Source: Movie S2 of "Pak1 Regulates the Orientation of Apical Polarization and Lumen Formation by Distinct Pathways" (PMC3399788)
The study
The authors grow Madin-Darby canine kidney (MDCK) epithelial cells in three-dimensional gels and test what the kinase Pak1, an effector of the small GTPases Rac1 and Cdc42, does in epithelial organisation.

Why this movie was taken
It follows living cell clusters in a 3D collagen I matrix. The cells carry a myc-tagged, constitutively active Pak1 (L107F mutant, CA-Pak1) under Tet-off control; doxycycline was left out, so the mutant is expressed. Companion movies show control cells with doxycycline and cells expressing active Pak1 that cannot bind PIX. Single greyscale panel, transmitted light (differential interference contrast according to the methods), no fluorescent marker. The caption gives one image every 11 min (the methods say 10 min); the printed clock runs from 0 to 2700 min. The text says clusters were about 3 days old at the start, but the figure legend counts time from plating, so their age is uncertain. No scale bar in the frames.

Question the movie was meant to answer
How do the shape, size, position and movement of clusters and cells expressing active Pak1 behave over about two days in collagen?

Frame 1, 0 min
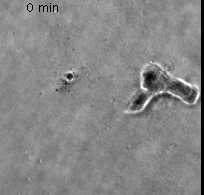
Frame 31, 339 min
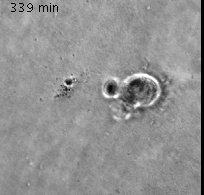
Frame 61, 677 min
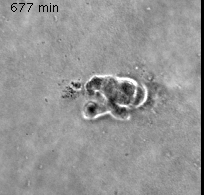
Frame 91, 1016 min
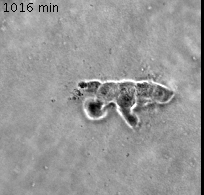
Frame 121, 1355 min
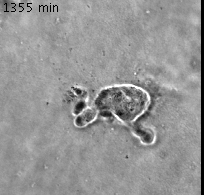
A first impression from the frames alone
One flank stays free of lasting arms and shed cells for 45 h, although the cluster reverses its travel axis several times. In the sampled frames, almost every lasting arm, lobe, outlying cell and both shed bodies arise from the two ends or from the flank facing the shed cells. This holds for the pointed arm at the start, the two legs at about 770-1100 min, both detachments at 1491-1525 min, and the rear and under-front cells after 1850 min. The opposite flank shows only shallow dents and brief corners. The notes describe no stable front along the long axis, but this side-to-side bias outlasts all reversals. Inference: the gel may differ on the two sides (density, fibre alignment, distance to a boundary), or the cells may keep a stable internal asymmetry such as a taut actomyosin edge. Active Pak1 might then randomise direction along one axis while leaving the other polarised. Optical shading can brighten one edge, but it should not remove protrusions from the outline. Protrusions out of the focal plane could be missed.

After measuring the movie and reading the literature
One side of a cell cluster stays smooth
In one cluster of kidney cells with active Pak1, lasting side arms grew only from one long flank for 45 hours while the other stayed smooth, but one cluster in one focal plane cannot tell a real cause from a few long-lived arms that happened to lie on the same side.

The first reader saw one flank of an active-Pak1 MDCK cluster stay free of lasting arms for 45 h. In this one cluster (1 of 1) that is what the pixels show. On the mid-flank, 0 of 3, 0 of 5 and 0 of 4 lasting lobes were on the upper side, for three ways of defining the body; any upper lobe appears in 6-8 frames of 240, against 47-109 below. The lower edge is rougher in 91% of frames and in 77-100% within every 30-frame block. Both shed bodies (2 of 2) left on the lower side. The cluster turned at frames 55, 74, 127 and 163, so the bias outlasts the reversals.

The limits matter. The frames carry about 16 effective samples. In frames 136-165 the hull measure is even. Lobes, a knob, a spike and a cell do rise at the upper corners. The upper halo is brighter, some cells leave focus, and there is no z-stack.

What causes it is untested. I first thought that the upper edge was pinned in the gel and that growth went down. The finer measure refutes this: both edges drift down in the first half; in the second half the upper edge moves up 9 px per 100 frames and the lower stays still. A quiet flank is therefore not a static one, and a rigid wall is not supported. A softer gel difference remains possible: fibre direction is known to bias spheroid invasion. An inner taut edge remains possible too, but no marker was imaged. The plainest reading is that three to five long-lived arms lie on the same side of a cluster that rarely rotates. Figure 1E shows a fixed CA-Pak1 spheroid with cells at opposite ends, so there is no sign of a general rule. Reuse of old tracks was tested and not supported.

The companions do not settle it. The control stays round; the PIX-binding mutant protrudes on several sides early and later regrows a spike in an earlier direction. No second CA-Pak1 movie exists.

Figure 4B shows this cluster and its smooth edge, but the text does not describe or count direction. The asymmetry is a real description of one cluster, of a known general kind. Many clusters in 3D with imaged collagen would be needed before calling it polarity.

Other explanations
A. Local collagen difference (density, fibres lying along the flank, a cleft), about 35%, untested. For: bias outlasts the reversals; fibre direction biases spheroid invasion in another system. Against: the upper edge is not fixed and moves up 9 px per 100 frames in the second half, so there is no rigid wall; gel was not imaged.
B. Out-of-plane protrusions or optics, about 15%. For: some cells lie out of focus at the right end from about frame 193 and the lower-right shed body defocuses; the upper halo is brighter, 246 vs 184 grey levels, which could hide small bumps. Against: clear lobes are seen on the upper corners; shading cannot remove a full arm.
C. Stable internal asymmetry such as a taut actomyosin edge, about 10%, untested. For: smooth outline; RhoA.GTP about 2-fold up in CA-Pak1 spheroids. Against: no marker; the upper edge advances outward late; focal adhesions and stress fibres fall in 2D CA-Pak1 cells.
D. Reuse of old tracks: not supported as a simple rule. Column occupancy of the lower gel before and after detachment does not match (r -0.27, best shift 21 px), though shed bodies confound this test and the late right leg does reach toward the shed body.

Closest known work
Nearest: PMC8887745 (opened, passages): cancer spheroids in flow-aligned collagen invade along radial fibres and are hindered across tangential ones. Same: invasion biased to one side. Differs: fibres measured, spheroids of cancer cells, cause controlled. Left as new: only the description of one CA-Pak1 MDCK cluster with a smooth flank over 45 h. PMC8115695 (opened, passages): mammary branches build a collagen cage along their flanks and invade at tips with back-and-forth motion; differs in that the cage surrounds the branch. PMC3972096 (opened, passages): local collagen alignment needed for MCF10A elongation and branching; no quiet flank. PMC3399788 (source, opened): same cluster, no side bias stated. PMC12822358 (abstract only): contractile cables and opposite protrusions in neural crest clusters. Seven searches gave no report of this pattern; they match titles and abstracts only.

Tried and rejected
Upper edge fixed in the gel with one-sided growth: proposed from five windows, rejected by the time-resolved measure. Simple track reuse: not supported. Automatic outlines for S1 and S3 failed on background texture, so these were judged by eye. A bright speck above the cluster could not be followed. Gel patch tracking near the cluster was too noisy for traction. No p value: bouts are few, linked and chosen after viewing.

